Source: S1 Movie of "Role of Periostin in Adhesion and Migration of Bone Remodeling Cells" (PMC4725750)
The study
The authors overexpress periostin, a secreted extracellular matrix protein, in mouse pre-osteoblastic MC3T3-E1 cells and macrophage-like RAW 264.7 cells, and test cell adhesion, migration and gene expression.

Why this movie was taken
It is the gap migration assay on a fibronectin-coated dish, using MC3T3-E1 cells. Labels in the frames mark control cells (transfected with empty vector) on the left and periostin-overexpressing cells (stable clone P3) on the right. The two populations were seeded on either side of a silicone culture insert; removing it left a cell-free gap, nominally 500 µm wide, which both could enter at the same time. Time-lapse microscopy, greyscale, with no fluorescent marker described; the exact contrast method is not stated. The paper shows pictures of this assay from 0 to 16 h, but the frame interval and the exact length of this movie are not given, and no clock or scale bar is visible in the frames seen.

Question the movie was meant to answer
How do control and periostin-overexpressing cells move on fibronectin, and do the two sides differ?

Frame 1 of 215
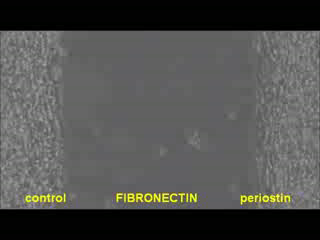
Two crowded sheets of MC3T3-E1 pre-osteoblasts face each other across bare fibronectin: empty-vector controls on one side, periostin-secreting clone P3 on the other. In other work, such cells grip fibronectin through integrins, mainly α5β1 and αv types, which link the matrix to actin. A cell given free space pushes out a lamellipodium by Rac- and Arp2/3-driven actin assembly, anchors it with new adhesions, then pulls its body forward by myosin contraction and releases its rear. Periostin binds αv integrins and also fibronectin, so it could alter adhesion or signalling through FAK and Akt. Because it is secreted, some may also reach the control cells. The assay asks whether making it changes how fast, or how cohesively, cells enter the gap.

Migration has barely begun, if at all. Both fronts are still nearly straight, as the insert wall left them, and no clear protrusions reach onto the fibronectin. Many cells near both margins lie lengthwise along the edge, probably because they aligned against the wall; to advance they would have to repolarise toward the open space. Both sheets look confluent, so neither side has an obvious head start in density. The few small bodies within the gap are probably stray cells or debris.

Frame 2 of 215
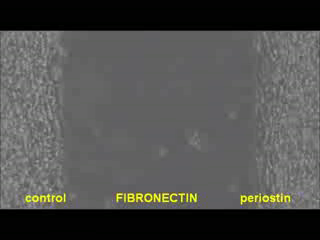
Neither population has moved measurably over this single frame step: the control and periostin-secreting fronts hold the same lines, the edge cells still lie along the margin, and the bodies in the gap have not shifted. That fits how slowly such cells usually crawl. Osteoblast-like cells in other work typically cover some tens of micrometres per hour at most, so one interval of a long time-lapse probably allows less movement than this image can resolve.

The stillness does not mean the cells are inactive. Edge cells may already be extending thin lamellipodia and testing the fibronectin with small new adhesions, but such flat protrusions would be hard to see at this contrast and compression. So far there is no difference between the two sides, and this step says nothing yet about whether periostin speeds or slows entry into the gap.

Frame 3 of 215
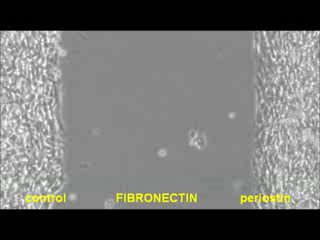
Neither population has entered the gap yet. The control and periostin-secreting fronts keep their positions and the edge cells still lie along the margin, so periostin has had no visible effect on migration so far. The whole image brightens at once, empty fibronectin included, so the cells' brighter look is not rounding or a change in adhesion.

The clearer view does show the starting state better. Along part of the control margin, a smooth pale strip lies outside the textured cells, and a narrower one follows the middle of the periostin margin. Each could be thin, spread cytoplasm of edge cells or just an optical halo; the control strip was faintly present before, so it is not new outgrowth. In the gap, several bodies are round and refractile, and one is a small clump. MC3T3-E1 cells that engage fibronectin through integrins normally flatten, so these are probably loosely attached or dying cells shed when the insert was lifted, rather than migrants from either front.

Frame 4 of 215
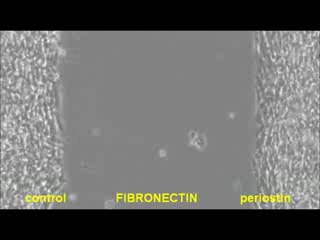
Both populations are still in the lag before entering the gap. Neither the control nor the periostin-secreting front has advanced, and the cells at both edges still lie along their margins instead of turning toward the open fibronectin. The image dims slightly everywhere, and the fine texture within the sheets flickers without any cell clearly changing place, so I would not read either as cell behaviour.

The pale strip beside the control margin keeps its width. That gives no sign of a lamellipodium growing there, although a very thin one could escape detection.

A delay like this is common when an insert is lifted in other gap assays: edge cells that have just lost contact on one side need time to polarise, build new integrin adhesions and orient their traction outward. Whether periostin shortens or lengthens that delay cannot be judged yet, because both sides are equally still.

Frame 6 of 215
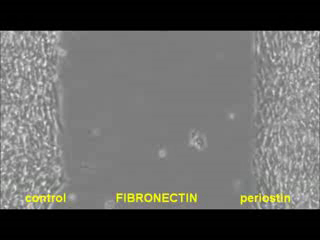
Both populations are still in the lag phase. Neither the control nor the periostin-secreting front has moved onto the fibronectin, and the pale strip beside the control margin has not widened.

The only local change is within the control sheet. Along its lower margin, a few short features that pointed across the edge now look more aligned with it. Edge cells may be shifting or reshaping against their neighbours, as crowded fibroblast-like cells do while still held by cell–cell contacts. However, the change appears in one step as the whole image dims and its texture is redrawn, so compression could account for it. Either way, these cells have not turned toward the gap.

The round bodies on the fibronectin keep their places without flattening. They are probably stuck to the surface rather than floating, but show no sign of the integrin-driven spreading expected of healthy cells. The two sides still do not differ.

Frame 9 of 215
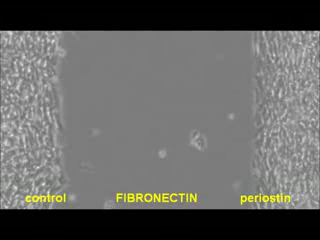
Both populations remain in the lag before invasion: neither the control nor the periostin-secreting front has advanced onto the fibronectin, and most edge cells still lie along their margins.

The control sheet offers one tentative sign of activity. Just below a long edge cell that still hugs the margin, a narrow bright line has broadened into a smooth pale patch that does not reach beyond the existing border. An edge cell may be flattening there, as it would if actin assembly and new integrin adhesions were spreading its cytoplasm before it crawls. However, much of the sheet's texture is redrawn at about the same time, so compression remains a plausible explanation.

On the periostin side, a rounded outline at the margin is clearer, but it too stays within the front. I would not count either as migration, and no periostin-dependent difference has appeared. The clump in the gap now looks two-lobed, probably two attached bodies, still without spreading.

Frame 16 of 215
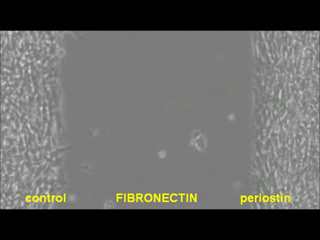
The control population now sends its first convincing processes onto the fibronectin. At the lower end of the smooth patch noted earlier, an edge cell extends a narrow, pointed process across the margin. It begins as a short spur, persists and becomes a distinct spike reaching roughly 20 µm into the gap, if the gap is near its nominal width. Because the patch lasted and then narrowed as the spike formed, it was probably real cytoplasm being reshaped rather than compression. The cell is probably repolarising from along the edge to across it, with actin assembly pushing the process out and integrin adhesions holding it, although the adhesions cannot be seen here. A second, oblique process joins the margin near the top of the field, where only a faint detached mark showed before.

Only these processes have advanced; the sheet behind them has not, so this is exploration rather than migration of the front. The periostin-secreting cells have no comparable outgrowth, but the smooth edge strip along the middle of their margin creeps out by about 4 µm, close to the limit of what can be resolved. Processes from two control cells are too little to say that periostin delays entry.

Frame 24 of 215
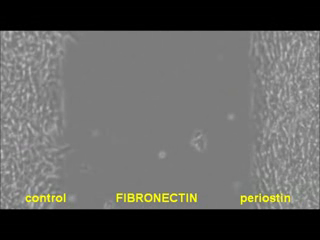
The control edge is loosening into individual protruding cells but has not yet advanced as a sheet. The lower process seen earlier persists and tilts, its tip gaining little if any ground, while the cell region behind it looks broader and more oblique. That cell is probably anchored through integrins on fibronectin and turning its body into line with the process, the step before myosin contraction can pull it forward. Just below, several edge cells that ran along the margin now form short features pointing toward the gap, so repolarisation may be spreading to neighbours, although softening of the image texture limits confidence in individual cells. The upper process becomes more distinct without reaching much further.

The periostin-secreting cells remain largely aligned along their edge, without a comparable process. They are not motionless, though: the smooth strip along the middle of their margin creeps on and now lies roughly 10 µm ahead of its first clear position, against about 4 µm for the long edge cells of the control. Controls thus send out processes earlier, while an edge cell of P3 may be spreading smoothly; neither establishes a periostin effect.

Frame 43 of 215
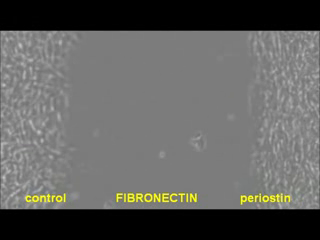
The control sheet has begun a slow, shallow advance instead of only probing the gap. The long pale edge that hugged its middle has shifted outward by roughly 10 µm, assuming a nominal gap width, and the cells near the top have gone somewhat further. The lower process has also gained about 10 µm but has become fainter, as the cells behind it take on a more oblique or crosswise orientation. This fits edge cells flattening and building traction on fibronectin, with their neighbours following, probably still linked by cell–cell contacts. No cell has broken away.

The periostin-secreting edge moves too, but differently. The smooth strip along its middle continues its slow creep by about 6 µm and now stands out as a gently curved border with a paler zone behind it. An edge cell is probably spreading a broad lamella there, though at this contrast a halo could contribute. Most cells behind it still run along the margin. Since the first clear frames the long edges of the two sides have moved similar distances at mid-height, roughly 15-20 µm, so the controls lead only where their processes stand out. That is too small a difference to attribute to periostin.

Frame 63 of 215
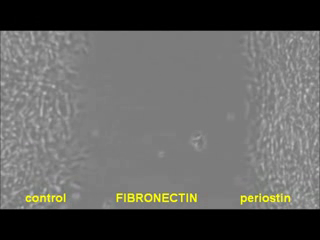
The control population has moved from scattered probing to collective invasion. Around its leading process, several edge cells now extend a fan of processes across the margin. The farthest tip gains roughly 40 µm at a fairly steady pace, if the gap is near nominal width, against about 10 µm over the previous, similar interval. The textured sheet follows, so this is more than exploration: the cells are probably sustaining cycles of actin-driven protrusion, new integrin adhesion and myosin contraction. Farther up, long edge cells still lie largely along the margin yet shift outward by about 25 µm. They may be spreading sideways or be moved by neighbours; either way, the sheet stays continuous.

The periostin-secreting front advances too, but only by roughly 8–15 µm. Its upper edge cells now send short processes straight across the margin, and a few small features point outward lower down, while the long edge cell between them and most of the sheet keep their parallel alignment. The control lead is now clearer and spans most of the front. Periostin might slow repolarisation or traction on fibronectin, but initial alignment or differences specific to clone P3 could also explain it.

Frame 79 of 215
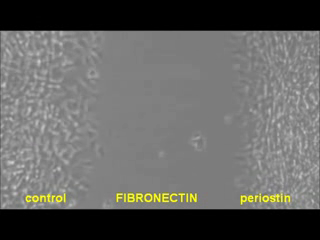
Both populations are now invading, and the periostin-secreting cells have picked up speed. The control front gains roughly 30–50 µm through its upper and middle parts, if the gap is near nominal width, while the lower fan advances less, so the front evens out. The long edge cells that still lay along the middle margin give way to oblique, crosswise and curved cells, which suggests repolarisation has spread along the edge. A sparser, smoother band now separates the leading cells from the dense sheet, probably because they flatten and pull ahead on integrin-based traction faster than followers fill in. The front also reaches the small body nearest it, which is no longer distinguishable.

One control cell near the upper margin, ring-shaped since about frame 69, is now compact and bright-rimmed. It could be rounding for mitosis or losing adhesion.

The periostin front gains about 20–30 µm, with short processes now crossing its margin while cells behind stay parallel. Its lag now looks more like delayed repolarisation than an inability to migrate, though controls still lead.

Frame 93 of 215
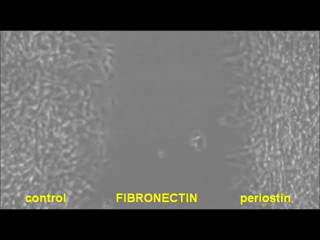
Both populations keep invading at more similar rates: the control front gains roughly 30 µm and the periostin-secreting front about 20–30 µm, if the gap is near nominal width. Controls keep most of their earlier lead, and the difference increasingly looks like a delayed start in clone P3.

The two fronts still differ in form. Control cells spread into a loose band with a smooth opening behind the upper leaders, probably flattened cytoplasm or space left as leaders outpace followers. Some leaders lie along the edge again, so orientation stays fluid. P3 cells send longer, pointed processes straight across fibronectin, while the sheet behind remains dense and parallel. Repolarisation thus seems concentrated in its front rows.

The bright-rimmed control cell quickly flattens into short, elongated forms, favouring mitosis or temporary rounding over death, though daughters are not resolved. The small body nearest P3 shifts outward as a process meets it, probably carried by that cell.

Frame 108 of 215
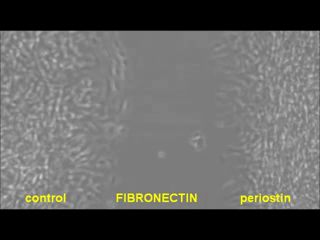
Both populations keep invading without an obvious pause. The control front gains about 40 µm through its upper and middle parts, if the gap is near nominal width, but less lower down. The periostin-secreting front gains about 25–30 µm above and less below, so the controls keep their lead and may be extending it slightly.

In the control sheet, followers are now engaged. Lower cells turn obliquely and fan toward the gap as the dense edge moves outward, while textured cells partly fill the opening behind the upper leaders. Leaders probably pull on neighbours through cell–cell contacts while followers make their own traction. The upper leaders nevertheless stretch along the edge, perhaps under tension from their neighbours, and still advance.

In P3, oblique and crosswise cells now extend several rows behind the upper front, so repolarisation is no longer confined to the front rows, as I had suggested. This supports delayed recruitment rather than lost motility, though it cannot isolate periostin as the cause.

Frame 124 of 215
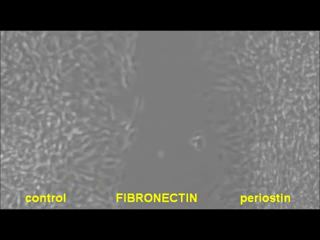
Both populations keep crawling across fibronectin without an obvious pause. If the gap is near nominal width, the control front gains roughly 25–45 µm, most at mid-height, and the periostin-secreting front about 25–30 µm. Controls therefore keep their lead, and the two sides move at nearly the same pace, which still fits a delayed start in P3.

The control sheet is loosening well behind its edge. A compact cluster of followers disperses into separate, outward-reaching cells, while smooth areas persist behind the leaders. With no cell breaking clearly free, the sheet is probably thinning as cells spread and pull forward faster than the rear refills the space. A mid-height leader lies along the edge yet advances steadily, so its long axis does not give its direction of travel; a broad, low-contrast lamella may be pulling it sideways.

P3 cells keep reaching across the gap in crosswise rows, with processes fainter at their tips, while the deeper sheet stays dense and mostly parallel. Traction there probably still comes mainly from the outer rows.

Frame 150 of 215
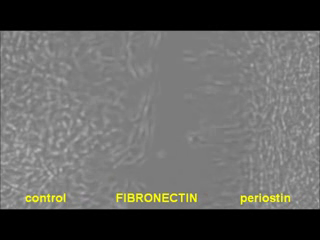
The periostin-secreting cells now keep pace with the controls through the upper and middle gap. If the gap is near nominal width, P3 tips gain roughly 35-55 µm there but only about 30 µm lower down, while controls gain about 60 µm at the top and 30-55 µm elsewhere. Per frame, neither front moves clearly slower than before, so the controls still hold the lead they built up earlier. Some P3 tips may have been present earlier but too faint to see.

P3 cells string out straight across the fibronectin, while the dense parallel sheet behind barely advances. The spaces between them look smooth, but thin followers could be hidden there at this contrast. The outer cells are probably pulling ahead on their own traction. One process meets the clump, which then shifts outward by about 15 µm and shrinks, so that cell is probably carrying or covering it.

Middle control leaders gather into a curved bundle along the edge, as smooth areas open above and below it. These neighbours may pull on one another along the edge, yet the bundle keeps moving sideways onto the fibronectin. The fronts have not met.

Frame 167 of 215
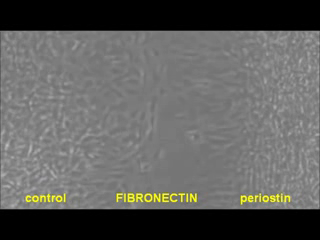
The two populations are close to meeting in the upper gap. If the gap is near nominal width, their faint tips are now only a few tens of micrometres apart there at most, a distance this contrast cannot measure well, while bare fibronectin remains wider below. Upper controls gain about 20 µm and the curved bundle only 10-15 µm, still lying along the edge, so tension between its cells may now be holding it sideways and slowing it. Lower controls advance further, about 35 µm, reaching the last small body on their side, while crosswise cells fan out behind them.

P3 tips gain roughly 20-30 µm at upper and middle levels, but the clump hardly moves, so any transport by a cell has paused. Behind the tips, crosswise cells form a more continuous band. Much of this texture appears abruptly early on, so many flattened cells were probably already there but too faint to see. P3's deeper sheet also looks less uniformly parallel in its upper part, suggesting that reorientation reaches further back. Neither side is clearly faster now.

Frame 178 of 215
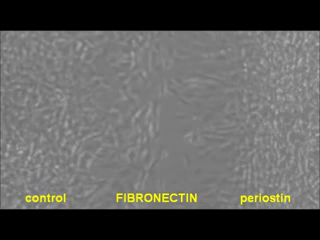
The control and periostin-secreting cells now appear to make first contact in the upper gap. Thin control cells abut the tips of crosswise P3 cells, with no resolvable bare strip between them, and a slender oblique process borders the open fibronectin just below. P3's curved processes sharpen abruptly there, so they may have arrived earlier, unseen, and which population some of these thin cells belong to is uncertain. In neural crest cells, such contact forms N-cadherin junctions and dismantles cell–matrix adhesions at the touching edge, which stops movement in that direction [PMC5988567]; whether either side has stopped here cannot be judged yet.

Below, fibronectin remains open. The middle control edge gains at most 10 µm, if the gap is near nominal width, while its curved bundle separates into several oblique cells. These leaders are probably less tightly bound than I inferred, so sideways tension alone may not explain their slow advance. Lower control cells gain about 20 µm, and the small body they reached shifts about 10 µm toward P3, so thin cytoplasm probably reaches beyond the edge that can be seen. Lower followers, mostly crosswise before, now look oblique or arched around a smooth area.

Middle P3 tips and the clump barely move, so periostin gives no visible speed advantage here.

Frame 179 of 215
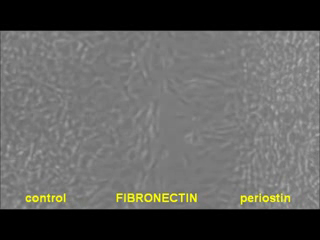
Neither population advances measurably over this single step. The middle control edge, the P3 tips and the clump hold their places, and the fibronectin below the upper contact stays open. The texture is redrawn across much of the image at once, most strongly in the control sheet. Distinct elongated control followers keep their positions through it, so compression, rather than a burst of cell rearrangement, probably explains most of the change.

The redraw also limits how the contact can be read. The upper control leaders now look more oblique, although the slender process bordering the open fibronectin keeps its place and the two populations still lie very close there. The arched control followers are fainter, which weakens that description. One step cannot show whether contact halts protrusion, and it adds nothing about periostin.

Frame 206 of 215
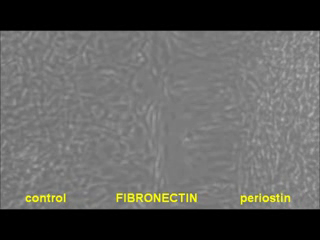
The control leaders are turning back along their edge instead of pushing straight across. The cells that looked oblique at mid-height swing progressively into a long, slender bundle that now extends down the lower front, while the edge gains only about 10 µm, if the gap is near nominal width. Their separation was therefore temporary, and tension along the edge, which I had discounted, is again plausible. In the upper gap the control leaders hold the line where they met P3, as contact-induced arrest would predict, but the mid-height leaders stall almost as much with open fibronectin still in front of them, so contact alone cannot explain it.

The small body ahead of the lower controls drifts about 15 µm from the control edge, then between about frames 198 and 204 travels roughly 40 µm across the gap to the nearest P3 cells, several times faster than either front. A thin P3 process has probably caught it and pulled it in, which would mean that fine protrusions already bridge ground that looks bare.

P3 cells form a fuller band of parallel, crosswise cells, including lower down, although some appear abruptly and may have been too faint before. The clump moves roughly 15–20 µm toward the controls and shrinks, consistent with renewed transport or covering by a cell. P3's upper dense sheet thins at its margin as oblique cells appear there, so recruitment probably reaches deeper. None of this shows a periostin effect.

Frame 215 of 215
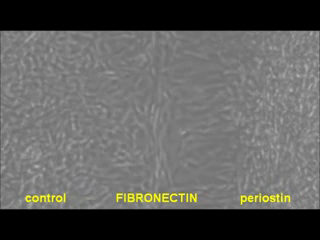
The two populations have nearly closed the gap but still meet as distinct cell arrangements. The control bundle at mid-height and below loosens into a narrow-waisted fan, its lower cells splaying obliquely toward P3. If the gap is near nominal width, its main cells shift by only about 5 µm, while faint processes now show about 20 µm ahead of them, so tension along the edge may still hold the cell bodies without preventing protrusion. Some P3 cells reach nearly to the controls in stacked crosswise rows, and the clump moves about 10 µm further, with no late burst of P3 speed. P3's dense margin keeps breaking into oblique cells, consistent with deeper recruitment. In the deep control sheet, most change is probably compression.

A thin smooth strip remains lower down, perhaps bare fibronectin, perhaps already covered by thin cytoplasm. In the upper gap the control leaders stay where they met P3, but the slow mid-height leaders keep this from being a clean test of contact-induced arrest. Overall, controls send out processes and speed up earlier and cover more of the gap, while P3 starts later but migrates well. Overexpressed periostin gives no visible net acceleration here; one clone in one field cannot show that it causes the delay.

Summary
Pre-osteoblasts released at a free edge repolarise, extend actin-driven protrusions, probably grip fibronectin through integrins and pull neighbours along. Molecules and adhesions were not visible, so this mechanism comes from other work. Frame interval is unknown, so times are frame numbers, and distances assume a 500 µm gap.

Neither sheet had moved more than about 5 µm by frame 9. Controls sent out clear processes by frames 11-24, while a smooth stretch of the periostin-overexpressing (P3) edge crept out slowly; at mid-height the two long edges had each moved only 15-20 µm by frame 43. Controls then invaded collectively (frames 43-63), and P3 invaded clearly by frame 79, when the fronts had covered roughly 90 µm (control) and 45 µm (P3). By frame 150 they had reached about 240 and 160 µm, P3 being further in the upper gap and less far below. Controls loosened into a broad band with leaders often lying along the edge; P3 cells lined up across the gap ahead of a dense, mostly parallel sheet. The populations met in the upper gap by about frame 178, and a narrow strip apparently remained lower down at frame 215.

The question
The movie answers partly. Both populations migrate well on fibronectin, but controls send processes and speed up earlier (frames 11-63) and cover more of the gap, roughly 280 µm against 200 µm at frame 215. About half the lead exists by frame 79. Between frames 79 and 150 controls gain about 150 µm and P3 about 115 µm, nearly equal above but clearly unequal below, so P3 looks mainly delayed and locally slower. Controls also lead on average in the companion movies on collagen I and untreated dishes, so the lag is not specific to fibronectin. Periostin therefore gives no visible net acceleration here. Thin, faint cells make front positions uncertain, and one field with one clone cannot separate periostin from clonal or seeding differences. Shared medium may also expose controls to periostin.

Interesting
1. Control leaders lie along their edge yet advance, while P3 leaders point across the gap (frames 150-215). On the untreated dish the pattern reverses: control leaders point across and P3 leaders lie along the edge. Leader orientation thus probably depends on substrate as well as clone. I am confident of the pattern, not its cause. Test: stain Golgi, cadherins and focal adhesions on each substrate, using several clones, inducible periostin and blocking antibody.

2. P3's deep sheet stays dense and mostly parallel while outer cells pull ahead; controls disperse further back. Periostin-rich matrix might restrain followers, or the clone may simply pack differently. Confidence is moderate, as texture changes abruptly. Test: track labelled nuclei, match density and measure traction.

3. Unseen processes probably bridge the last bare strip. Mid-height control leaders gain only about 15 µm between frames 167 and 215, though no contact is visible there, and around frames 198-204 a small body near the control edge crosses some 40 µm to the P3 cells, several times faster than either front. A P3 process may have pulled it in, and hidden contact may explain the stall; tension along the control edge is an alternative. Confidence is high for the stall and the body's move, low for the cause. Test: membrane labels for each population, wider gaps and beads on the substrate.

